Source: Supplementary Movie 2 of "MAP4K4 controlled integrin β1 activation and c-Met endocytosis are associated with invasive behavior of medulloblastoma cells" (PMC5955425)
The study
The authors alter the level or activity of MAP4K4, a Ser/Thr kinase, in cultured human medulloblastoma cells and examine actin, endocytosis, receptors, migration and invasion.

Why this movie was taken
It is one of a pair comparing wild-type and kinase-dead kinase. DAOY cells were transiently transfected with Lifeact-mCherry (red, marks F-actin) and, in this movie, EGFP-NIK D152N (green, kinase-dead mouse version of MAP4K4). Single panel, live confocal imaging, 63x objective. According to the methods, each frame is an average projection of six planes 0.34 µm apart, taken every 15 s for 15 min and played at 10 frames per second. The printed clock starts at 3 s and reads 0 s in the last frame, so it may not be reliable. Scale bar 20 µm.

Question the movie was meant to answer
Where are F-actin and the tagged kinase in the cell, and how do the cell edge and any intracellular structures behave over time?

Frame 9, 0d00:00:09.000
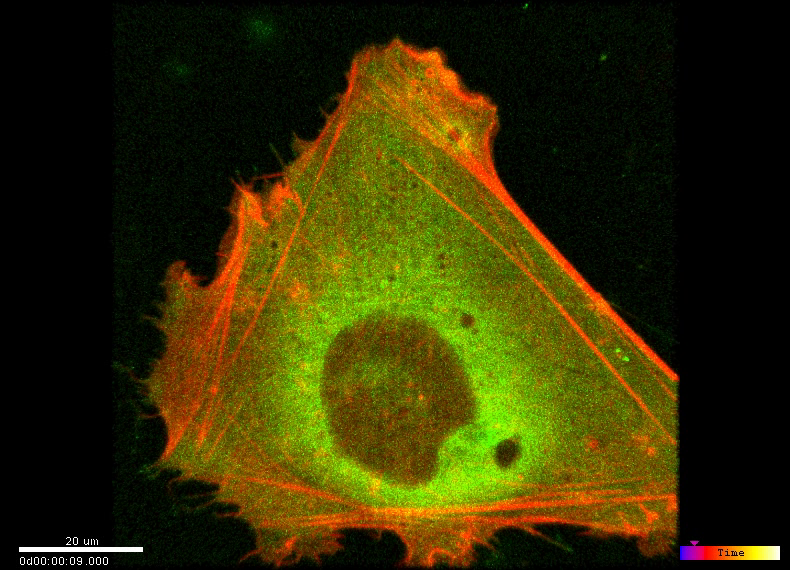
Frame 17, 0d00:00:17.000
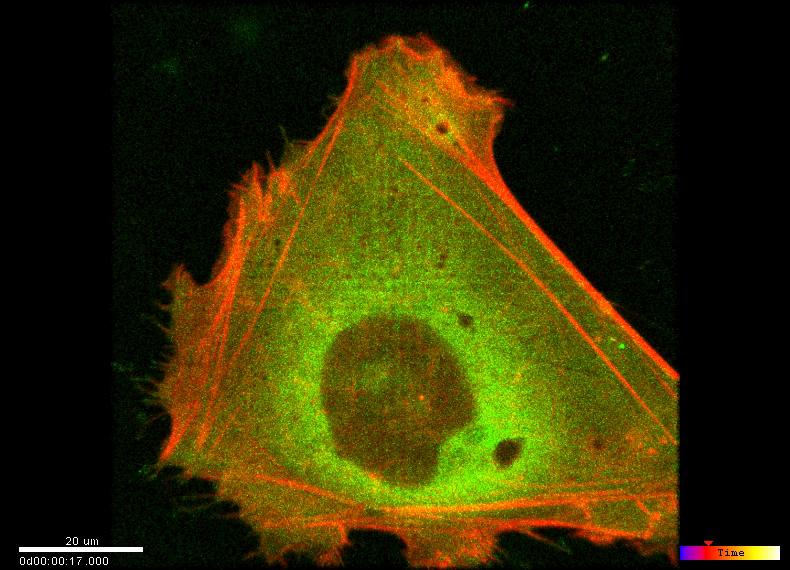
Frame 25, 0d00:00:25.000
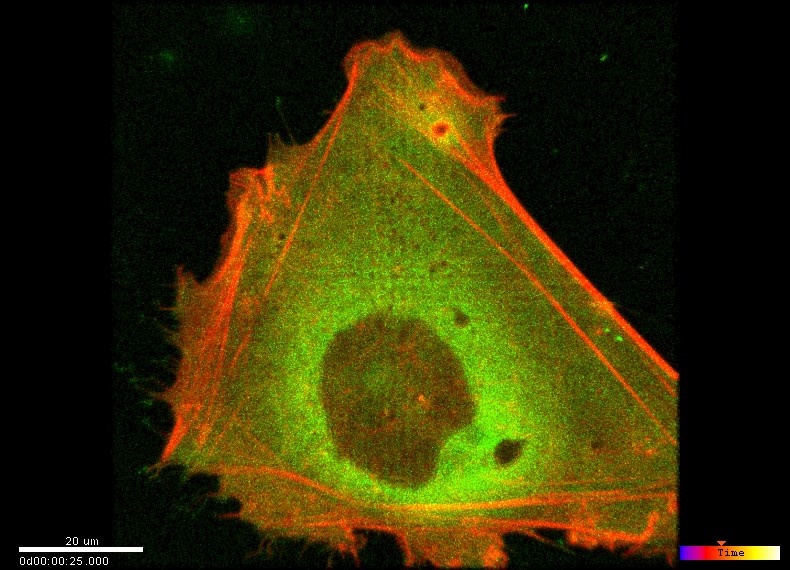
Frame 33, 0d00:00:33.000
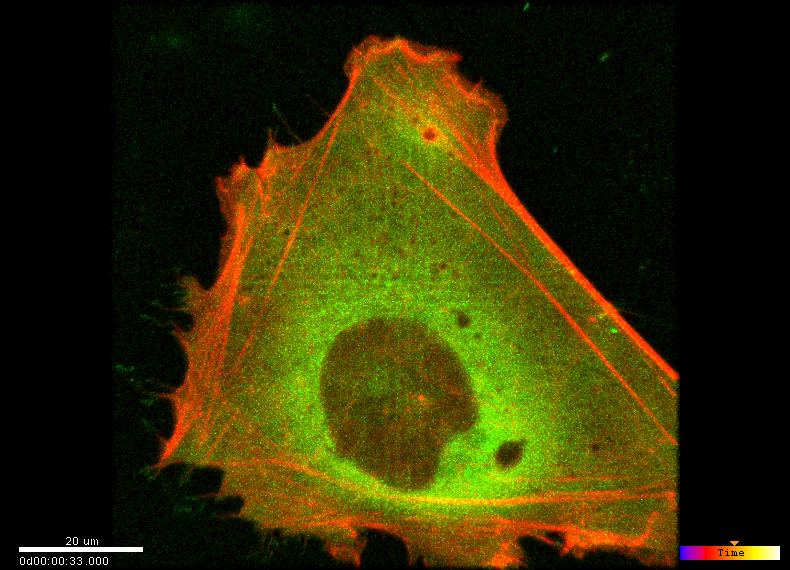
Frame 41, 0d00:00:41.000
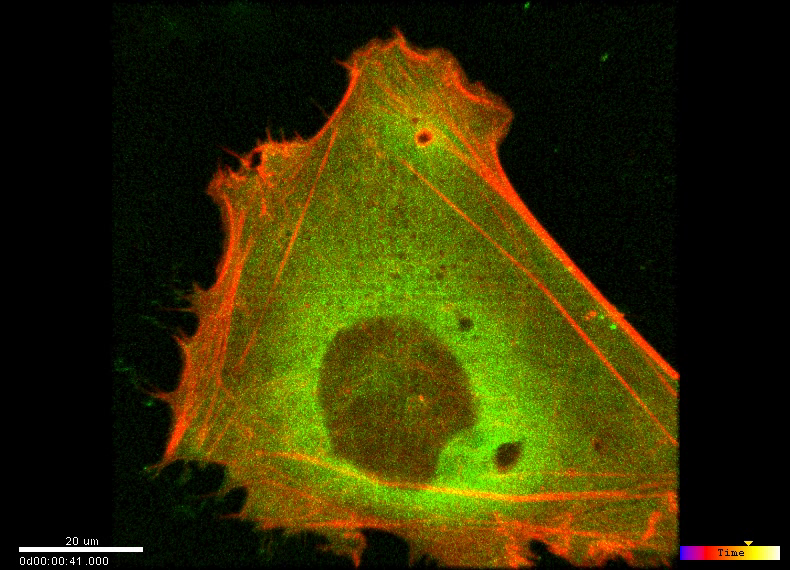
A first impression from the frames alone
One vesicle loses a partial actin patch and then gains a complete, minutes-long actin coat at constant lumen size. Seen: a one-sided actin patch appears near frames 7-11 and the dark lumen is clear again near frame 17. A full ring condenses by about frames 20-25 and persists to about frame 57, while the lumen stays about 1.5-1.8 µm wide. It travels both with and without a strong ring. Established: repeated actin assembly ('flashing') is known on some phagosomes and endosomes. Inference: actin is renucleated on the same membrane, and the coat neither crushes the lumen nor is sufficient for movement. About nine minutes at the stated interval is long for a transient flash, so a stalled or abnormal maturation step is possible.

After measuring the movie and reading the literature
One vesicle gains a lasting actin shell
In one cancer cell carrying an inactive form of the kinase MAP4K4, one 2-micrometre vesicle became enclosed in an actin shell that stayed for about ten minutes without squeezing it, while the vesicle twice shifted and left a piece of the shell behind.

What cannot be settled comes first. Whether actin is renucleated needs FRAP, whether the vesicle is a macropinosome needs a fluid marker, and whether the kinase mutation matters needs more than one cell per genotype. The one mechanistic test possible here, for an opening in the shell, was negative (37).

One vesicle near the apical edge can be followed as a dark hole in the green kinase signal. Its diameter is 2.00 ± 0.08 µm throughout (21), so the apparent filling of the lumen in red is actin around or above it, not shrinkage. Cell drift, duplicated frames and whole-cell focus shift are excluded (1, 21).

The early 'patch' is weak. Bright material lies beside the vesicle in frames 5-10, but no brighter than the stress fibres it is crossing (24), and the hole is shallower at frame 9 (5). 'Loses a partial patch' is not established.

The complete ring is real. Ring-to-surround ratio rises from 0.99 at frame 16 to 1.33 at frame 21 (15), and from frame 20 to 60 no direction around the rim is open, whereas the same test finds 11 of 16 open at frame 16 (37). The ring thus lasts about ten minutes and is still present when the movie ends. Two other large holes in the cell have none (37).

The shell is not simply static. In 2 of 2 large late shifts, frames 29-33 and 58-60, the lumen moves aside, cytoplasm refills its old place and an actin lobe stays behind (23, 36); the first lobe fades in about a minute (36). I first read this as escape followed by a new coat. The measurements do not support that: the rim stays closed and summed actin falls from 65.4 to 52.7 at frames 28-33 (37). Remodelling of a closed shell is the better reading. The clearest regain is at frames 43-49, when summed actin rises 50.5 to 65.6 (37), though a local depth change is possible.

The vesicle moved faster before the ring (1.42 versus 0.71-1.03 µm/min; 15), but ring change and step size are uncorrelated (21), so neither propulsion nor retention is shown.

In the one wild-type cell rings last about 1-2.5 min where they can be followed (22, 30). Vesicle size, display and sampling differ, so no genotype effect follows.

Fig 4A prints this vesicle bare, ringed and shifting, without describing the sequence (4, 8). Minutes-long repeated actin cages are known on phagosomes (PMC2920849; 34, 35), and coat exit on macropinosomes (PMC8590015; 17, 29). What is left is a single new instance of a known kind.

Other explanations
1. Shedding through a gap and formation of a new coat: 20%. For: the figure-8 and empty lobe (23, 36). Against: no gap, no rise in summed actin (37).
2. Static coat: 10%. Against: left-behind lobe that fades and the dip and regain at frames 43-49 (36, 37).
3. Two objects, one for patch and one for ring: 3%; one green hole is tracked at constant diameter (21). A second closed compartment at frames 29-32: 5%; the lobe contains green cytoplasm (36).
4. Local depth change: about 50% for frame 9 and for the dip at 43-44, about 10% for 29-33. Whole-cell shift excluded (21).
5. Early patch is a stress fibre or fold crossing the vesicle: 65% (24).
6. Invagination open to the medium: 10%; no fluid marker in this movie.
7. Lifeact or overexpression stabilises the shell: not testable.

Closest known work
Nearest: PMC2920849 (opened; 34, 35), Cryptococcus phagosomes: repeated actin cages on one phagosome, mean flash 285 s, some tens of minutes, not propulsive. Same: a cage lasting minutes on one vesicle. Different: phagosomes with cargo; here a cargo-free-looking vesicle, with part of the shell left behind. It cites Yam and Theriot 2004 and Liebl and Griffiths 2009, which I did not read (31: a guessed id was not in the collection).
PMC8590015 (opened; 17, 29), Phafin2: new macropinosomes sit in a dense actin coat and squeeze out through gaps; knock-out macropinosomes keep FilaminA until they collapse. Same: vesicle displaced from its coat. Different: no gap measured here, no collapse.
PMC8236918 (opened; 20), CYRI-A: actin on macropinocytic structures about 36 s, then about 54 s with CYRI-A. Shorter.
PMC8654373 (opened; 33): excess actin around early endosomes after CapZ loss impedes their movement and fusion.
PMC4179697 (opened; 32): review; no relevant passage found.
Left as new: only this instance, a closed shell of about 10 min on a macropinosome-sized vesicle with unchanged lumen and partial shell loss.

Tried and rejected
My own first reading, serial escape through a gap and re-coating, was tested and not supported: 0 of 16 rim directions open at any frame 20-60, with frame 16 as positive control (11 of 16), and summed actin falls at frames 28-34 (37). Its apparent support, the new-site annulus rising 188 to 235 (36), is explained in part by the old ring already lying over that site. Refilling of the old site by green (37) occurs whenever the lumen moves far enough and is not by itself evidence of escape. Ring change versus step size: no correlation (21). Drift, focus, lumen shrinkage: none (21). Early patch brighter than fibres: no (24). Ring-fit offset at frames 8-10: unreliable among fibres, not used (21). Wild-type ring search: cluster contrast 27-74 in frames 9-21 against a null 95th percentile of 26.6; pair tracking jumps, so no lifetime is taken from it (30).

